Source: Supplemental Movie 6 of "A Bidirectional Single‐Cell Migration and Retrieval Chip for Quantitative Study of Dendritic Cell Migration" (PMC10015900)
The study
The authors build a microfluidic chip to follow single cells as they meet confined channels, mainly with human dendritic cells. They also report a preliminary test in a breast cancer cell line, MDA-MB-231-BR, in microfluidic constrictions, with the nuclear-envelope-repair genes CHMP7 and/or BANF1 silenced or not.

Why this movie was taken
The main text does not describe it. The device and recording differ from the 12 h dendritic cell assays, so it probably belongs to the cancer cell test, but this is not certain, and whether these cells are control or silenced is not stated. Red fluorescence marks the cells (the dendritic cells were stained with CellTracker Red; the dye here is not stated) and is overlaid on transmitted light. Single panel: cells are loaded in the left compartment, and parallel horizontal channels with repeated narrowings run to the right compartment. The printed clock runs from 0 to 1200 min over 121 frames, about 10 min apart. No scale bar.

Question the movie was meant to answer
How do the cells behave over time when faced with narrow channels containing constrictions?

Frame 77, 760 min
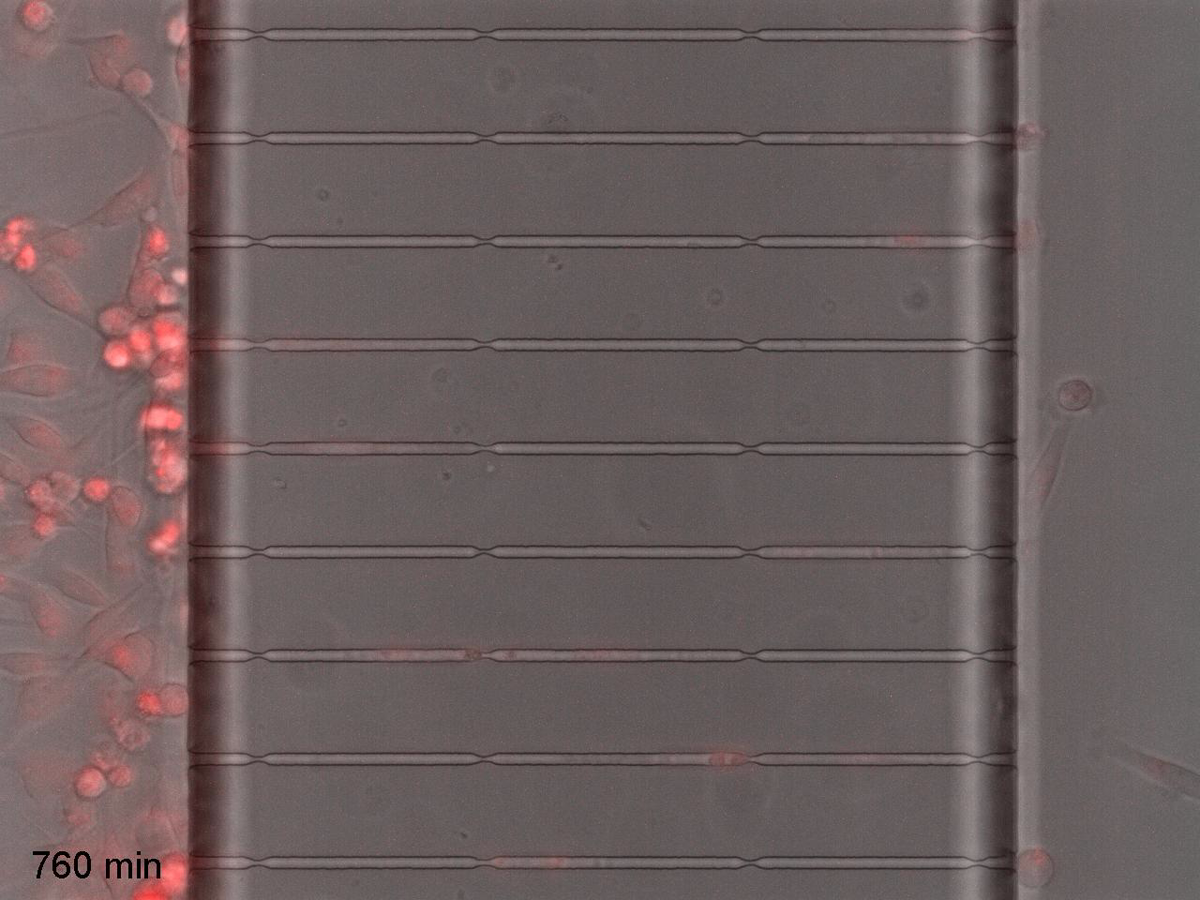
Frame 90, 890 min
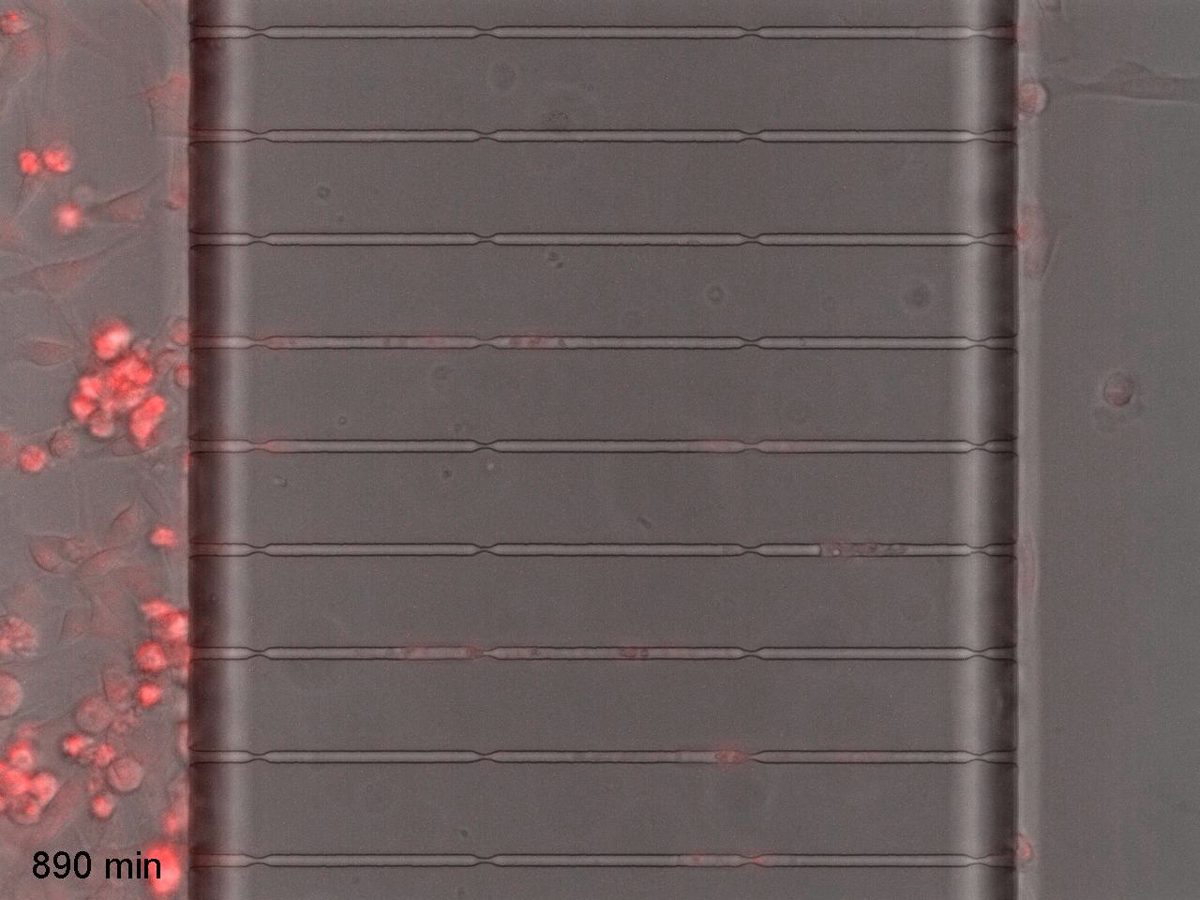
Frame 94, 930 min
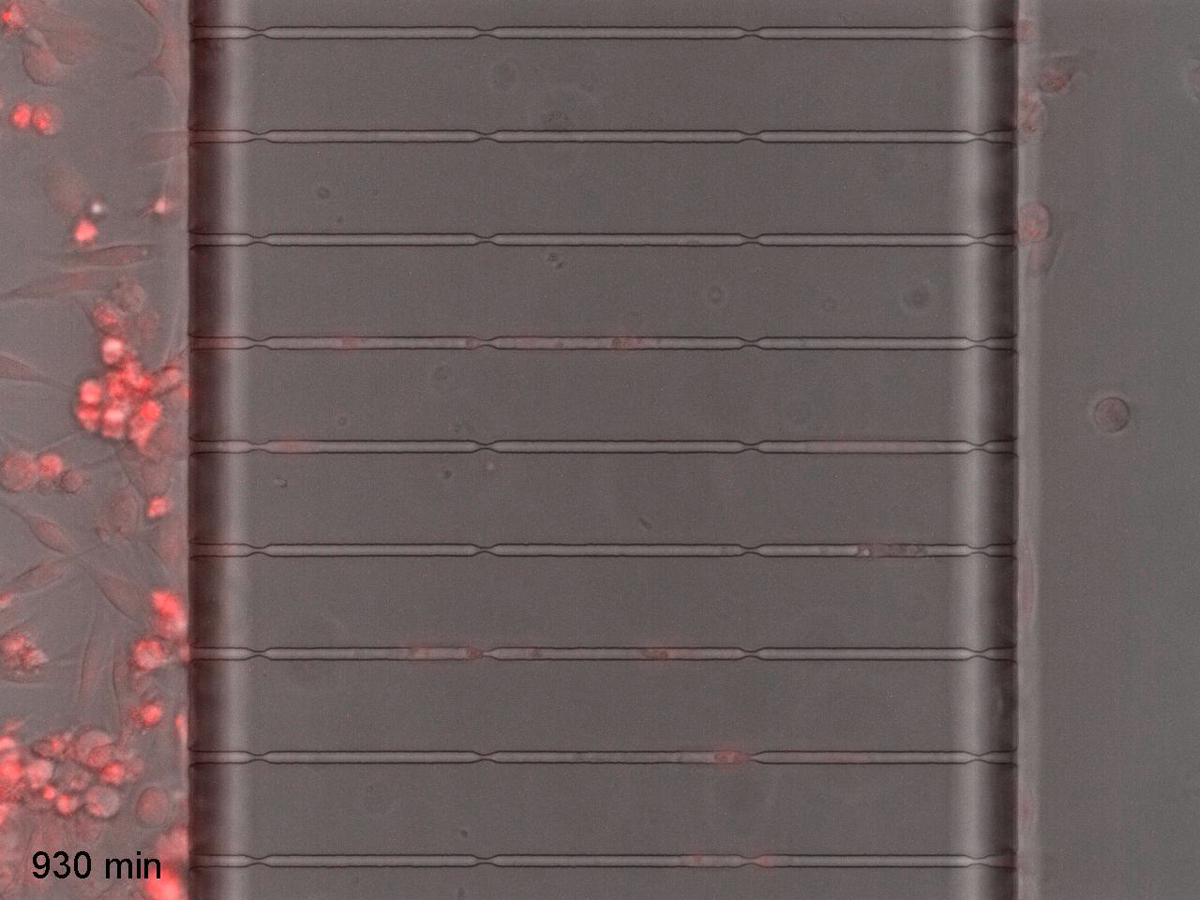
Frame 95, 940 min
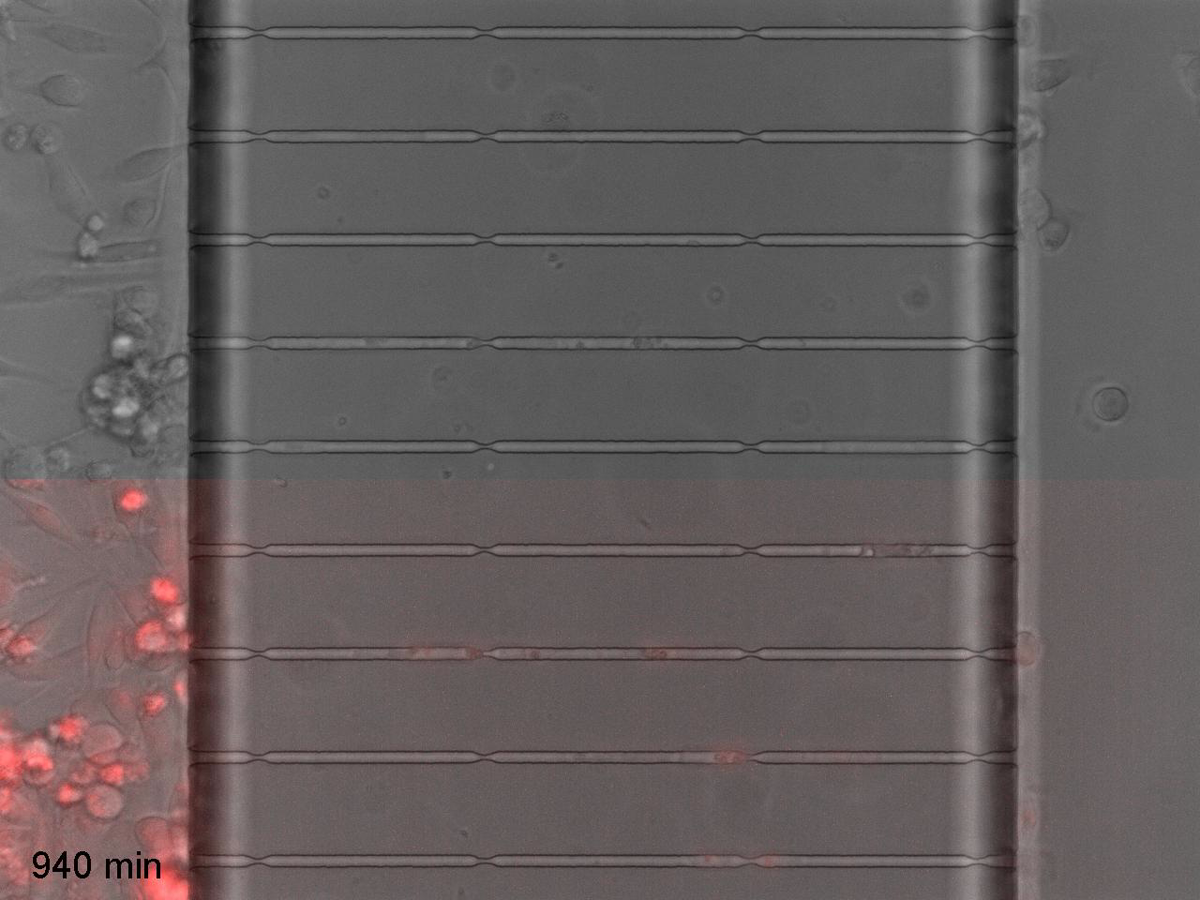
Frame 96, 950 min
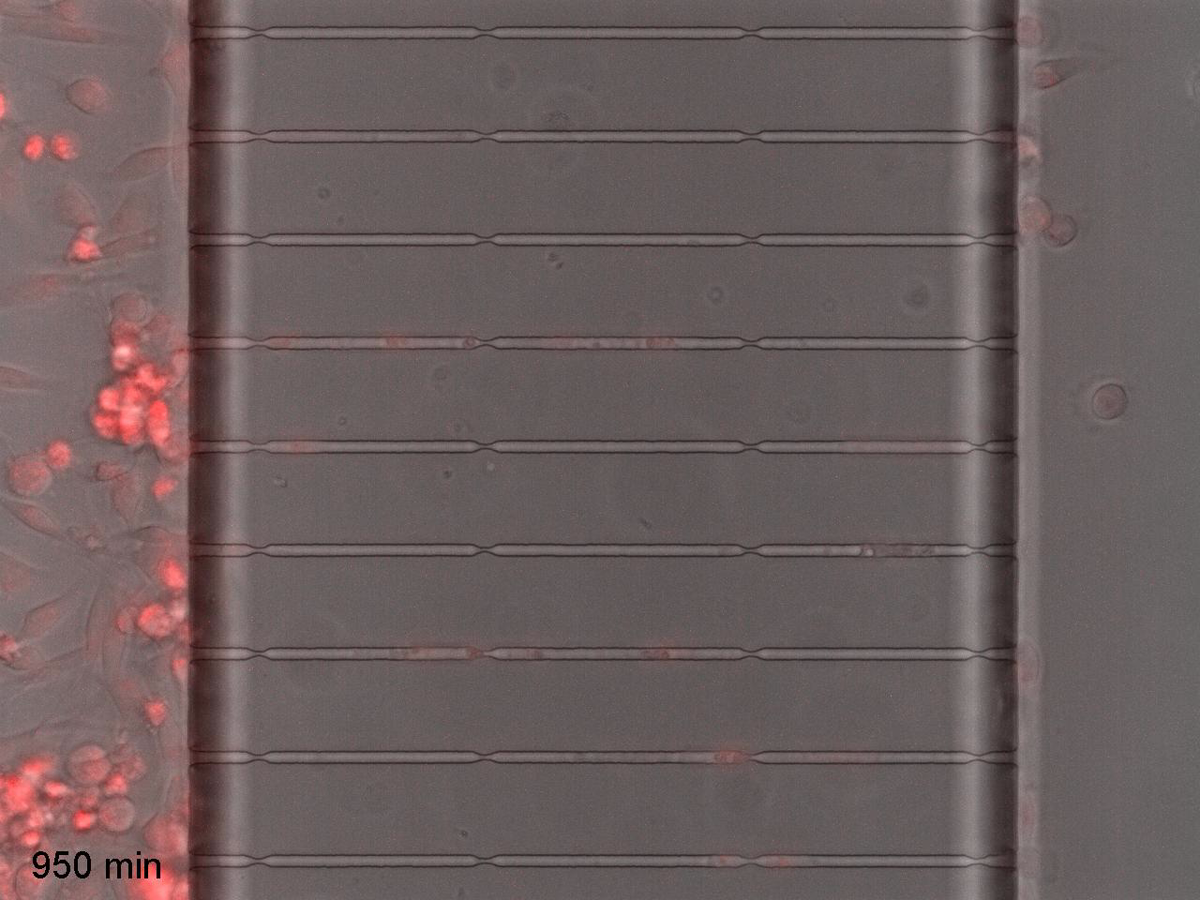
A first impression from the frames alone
The two-lobed cell rounds up and divides almost as soon as it leaves confinement. Seen: after hours stretched in the last segment, this cell began emerging around 760 min, became one large sphere at the exit and was two bodies by 830 min. Known from other work: mitotic cells normally need to round, and tight confinement can disturb rounding and spindle assembly. Inference: the channel may have held the cell in G2 or delayed mitotic entry until release, or a cell already nearing mitosis may have stalled because it was large or was dismantling its adhesions. Either would link cell-cycle state to the long stall. No clear division was noted inside any channel, which fits but rests on few cells.

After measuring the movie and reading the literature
Squeezed cell rounds up and divides after exit
A cell that spent hours stretched in a narrow channel rounded up as it came out and became two cells about 50 minutes later, but of five cells followed after exit only this one split within an hour, so release from the channel is not shown to trigger division.

The event is real, but no available test shows that leaving the channel caused it. There is no cell-cycle reporter, chromatin label or unconfined control, and the one possible test, comparing neighbours, went against a fixed link: of five cells followed after exit, one split within an hour.

In channel 2 a single cell enters at about 90-100 min, reaches the last narrowing at about 450 min and stays nearly still for some five hours. Its front swells into the right compartment at 750-770 min, the rear leaves within a few frames, and at 790-820 min it is one smooth sphere of fitted radius 20.5-21 px, well above blank controls. At 830 min two bodies stand in its place; one spreads weakly and the other stays bright and blebbing. Division is inferred from shape and timing, and the products cannot be followed securely beyond about 870 min.

The first channel-9 cell left at about 580 min, rounded to the same size and split cleanly between 810 and 820 min. The second channel-3 cell left at about 880 min and probably split at 1010 min. The channel-1 cell stalled for about 350 min and had not divided about 260 min after leaving; the first channel-3 cell had not divided after about 270 min. The delay varies about fivefold and does not follow time stalled, though five cells cannot prove randomness. The longer spheres in channels 9 and 3 (about 130 and 110 min) leave slowed mitosis possible. The two-lobed pattern is also seen in another passing cell.

The claim that nothing divides inside channels is unsafe. Cells in three of nine channels compact and bleb inside, and in two of them separated red pieces follow. Division, fragmentation and death cannot be told apart.

The simplest reading is ordinary mitosis in a cycling cell line, visible once there is room. A more interesting one remains open for this cell alone: rounding may have helped draw out the rear. Escape by mitotic rounding is known for epithelial cells between micropillars. MDA-MB-231 can divide elongated in collagen, and vertical confinement delays and disturbs HeLa mitosis.

The source paper passages, figures and supplement examined do not describe this movie or any division. The dendritic cell movies cannot test it. Whether the cells are control or silenced is unknown, which matters because CHMP7 and BANF1 also act at mitosis (abstract). The result is a confirmed but mostly ordinary event.

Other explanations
1. Mitotic rounding began at or just before exit and helped pull the cell out. For: after about 5 h almost still, the rear left in a few frames while the outside part swelled into a sphere (1 cell); MDCK cells can escape confinement by mitotic rounding (PMC4696517). Against: rapid rear release also follows nuclear passage without division; no cycle marker; in channels 9 and 3 the split came long after exit. About 15%.
2. Confinement held the cell in G2 or delayed mitosis until release. For: short delay in this cell; long spheres in two others. Against: 1 of 5 within an hour, a long-staller that did not divide, possible in-channel events. About 10%.
3. Not a division but a second cell, fragmentation or death. For: one product is bright and blebbing, product radii look unequal, identity is lost later. Against: a single track enters; one sphere is replaced by two cell-sized bodies within one frame; channel 9 gives a clearer pair. About 5%.
The supporting point that nothing divides inside channels is weak: compacted, blebbing plugs occur in 3 of 9 channels (6, frames 86-100; 7, frames 48-60; 8, frames 43-57), in 7 and 8 followed by separated red pieces. Division, fragmentation or death cannot be told apart.

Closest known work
Nearest: PMC4696517 (opened at passages): MDCK cells between micropillars too narrow for rounding escape, divide normally and return; those that cannot escape misorient spindles and more often die. Same: division outside after confinement. Differs: epithelial pillars, mitosis drives the escape; here a migrating cell leaves a channel. Left as new: one example at a migration channel exit, without proof of cause.
PMC4872764 (opened at passages): HT1080 and MDA-MB-231 can divide elongated in 3D collagen, with elongated division also in about 12 µm channels and mitosis not delayed in 3D. Argues against confinement always blocking division; channels are wider.
PMC3382600 (opened, only the abstract passage returned): HeLa under 3-7 µm vertical confinement show delayed mitosis, uneven and multi-daughter division and death. Supports confinement disturbing mitosis, not exit-timed division.
PMC7423972 and PMC7063569 (not opened, abstracts): rounding mechanics and division under confinement.

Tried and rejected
Automatic area segmentation at the exit: merged bodies and wall halo, so no volume test. Automatic rear position by template difference: dominated by the constriction edge, so the kymograph was read by eye. Circle fits for channels 3 and 1 gave inconsistent radii (13-21.5 px) and are not used. Two-lobed form as two cells: not favoured, since another passing cell has the same pattern and one track entered. Division rate inside versus outside channels not calculated, because in-channel events cannot be scored reliably. Dendritic cell movies as controls: different cell type and device.

